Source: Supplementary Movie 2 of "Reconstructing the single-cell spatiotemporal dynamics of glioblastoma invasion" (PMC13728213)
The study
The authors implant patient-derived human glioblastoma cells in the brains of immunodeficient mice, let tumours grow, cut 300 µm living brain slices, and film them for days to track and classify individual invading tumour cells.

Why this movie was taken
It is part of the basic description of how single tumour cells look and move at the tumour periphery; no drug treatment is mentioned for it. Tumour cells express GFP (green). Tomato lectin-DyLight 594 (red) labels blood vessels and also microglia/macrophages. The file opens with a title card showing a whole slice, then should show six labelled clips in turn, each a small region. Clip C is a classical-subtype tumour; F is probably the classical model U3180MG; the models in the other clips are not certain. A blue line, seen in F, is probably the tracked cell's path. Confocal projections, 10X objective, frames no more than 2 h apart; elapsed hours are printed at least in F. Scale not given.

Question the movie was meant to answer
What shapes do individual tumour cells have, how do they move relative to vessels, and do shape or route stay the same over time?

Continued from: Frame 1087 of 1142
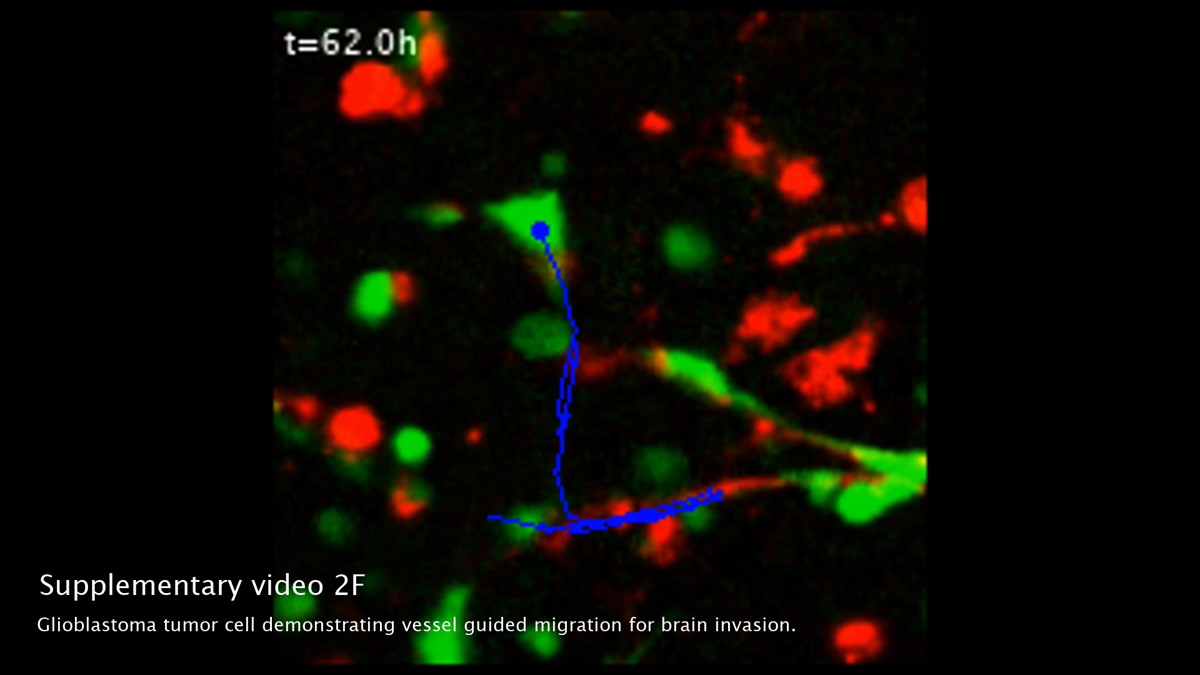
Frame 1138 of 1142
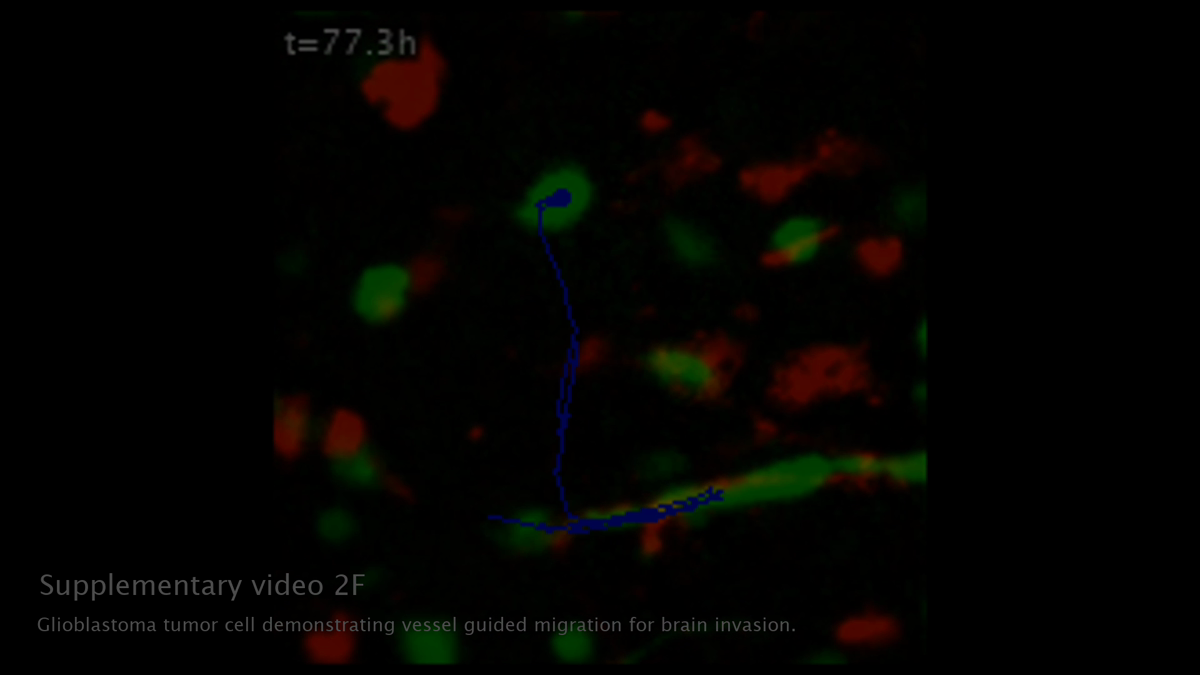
The vessel outlasts any one cell as a route: after the marked cell left the lower capillary, another takes it over, heading the opposite way. At 65.5 h GFP-positive cells are bunched at the junction; by 69.7 h one has stretched onto that arm, and by 73.1 h its process covers the stretch where the marked cell had shuttled. The shared wall probably guides both by adhesion.

The marked cell's identity becomes uncertain. A separate GFP-positive segment slides in beside it from 62.0 h and the two form one long shape at 65.5 h. By 66.3 h the segment is gone and only a dim ring remains under the marker, faintest near 70 h and bright again from 71.4 h as a plump oval with no long process. The cell may have left and re-entered the imaged depth, or the marker may have passed to a neighbour; pre-division rounding or failing health could also give a compact final shape.

The dim cell I raised as a possible daughter brightens and elongates at 65.5 h. From 68 to 71 h a dim body moves from its place to a short lectin-positive segment, most likely the same cell switching to a new wall. Between 64.6 and 65.5 h the upper-arm cell loses its strand to the junction and compacts against an arriving lectin-positive cell, perhaps being engulfed. The last dimming is a clip fade.

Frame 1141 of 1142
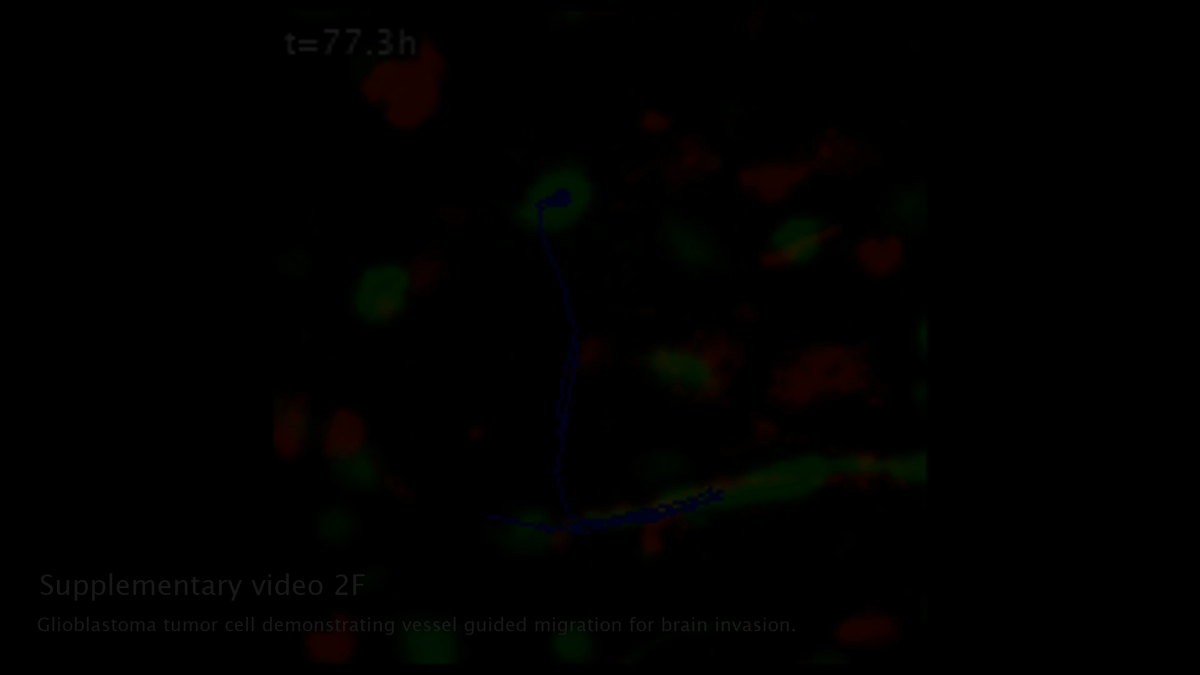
The tissue does not advance here: the clock stays at 77.3 h while GFP, lectin and text dim together as the clip fades, so no cell is dying or losing its reporter.

The two vessel users are last seen in contrasting states. The marked cell is a plump oval in open neuropil, with at most a short, blunt taper and no long process, so it shows no clear heading. The newcomer is still stretched along the capillary, its thick body toward the junction and its thinner end over the stretch the marked cell left. Lectin persists beside that thinner end, which supports a remaining wall as its guide.

"Vessel guided" clearly describes only the first part of the marked cell's history. The next part followed a faint lectin strand that may or may not be a vessel, and the cell ended off any clear wall. Across the clips, vessels channel movement while cells hold them, but neither route nor shape is permanent. Whether the marked cell was pausing, preparing to divide or failing remains unknown.

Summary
Glioblastoma cells invade brain singly: a thin process finds grip, and the body follows, probably pulled by actomyosin. Capillaries act as guide rails without fixing direction. In clip A, a U3013MG cell forked at 24.1, 32.7 and 41.2 h while crossing capillaries, then rounded and broke down at 65 to 67 h. In B, another came along a fine side branch, joined a vessel by 22.7 h and backed up between about 40 and 55 h. In C, a U3180MG cell's process met the middle capillary by about 23 h and a distant one by 43 h; its body moved mainly from 27 to 45 h, then paused from about 66 h with the process still out. In D, a U3013MG cell went from spindle to forked (46.9 h) and back to spindle, leaving its vessel and meeting it again farther along; a second cell used the same detour in reverse. In E, a U3180MG cell left one vessel by 7.6 h, reached another by 42.5 h and reversed twice along it. In F, a cell shuttled along a capillary until 31.4 h, left along a faint lectin strand by 37.4 h and ended as a plump oval, while another cell took over the wall. Lectin-positive cells, probably phagocytes, were present throughout.

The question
The movie answers partly. Peripheral cells were forked, spindle-shaped with one or two processes, club-shaped or rounded. They crossed capillaries (frame 238), moved along them (379), or went from one vessel to another through neuropil (880). Neither shape nor route was permanent: D shows changing shape (595, 727), E changing route (736 to 934) and F departure from a clear vessel wall (943 to 1087). Some apparent neuropil routes may be guided: faint lectin lay under the approach in B and the exit in F, though none under the bend in D. In mouse tumours U3013MG grows mainly along vessels and U3180MG diffusely (PMC12276355), yet here both lines used both routes, so a line's preference does not bind each cell. The clips are selected examples, so they show that switching occurs, not how often or why. Projected depth leaves some contacts and identities uncertain, notably in F after about 65 h.

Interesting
First, reversals on a vessel may reflect competition between opposite ends. In E, one process disappeared between 74.0 and 78.2 h as another grew the other way (frame 934). I am fairly sure of the reversals but only moderately of competition, because a neighbour may contribute. Laser-cutting one process, or filming actin and myosin reporters, would test it.

Second, some capillaries shorten or break close to tumour cells. In D a junction vanished between 2.8 and 4.3 h as the cell's process reached it (frame 727), and in E a tumour-coated free end recoiled mostly between about 36 and 50 h (frame 880). Lectin is supplied in the medium and its signal rises during the first day in the paper's Supplementary Movie 1, and most vessels stay labelled for days in the wide fields of Supplementary Movie 6, so bleaching alone is unlikely. Regression without flow, or tumour-cell pulling, remain open; my confidence in a tumour role is low to moderate. Tumour-free slices at this magnification, an endothelial reporter and blocked contractility would separate these.

Third, lectin-positive spots travelled with the tracked cells in A and D, and in A the spot stayed behind when the cell lost its GFP (frame 238). It could be internalised lectin, engulfed material or an attached phagocyte fragment. I am fairly sure it moved with the cells, but not of its origin or of any link to the death. High-resolution z-stacks with lysosome, microglial and death markers would tell.

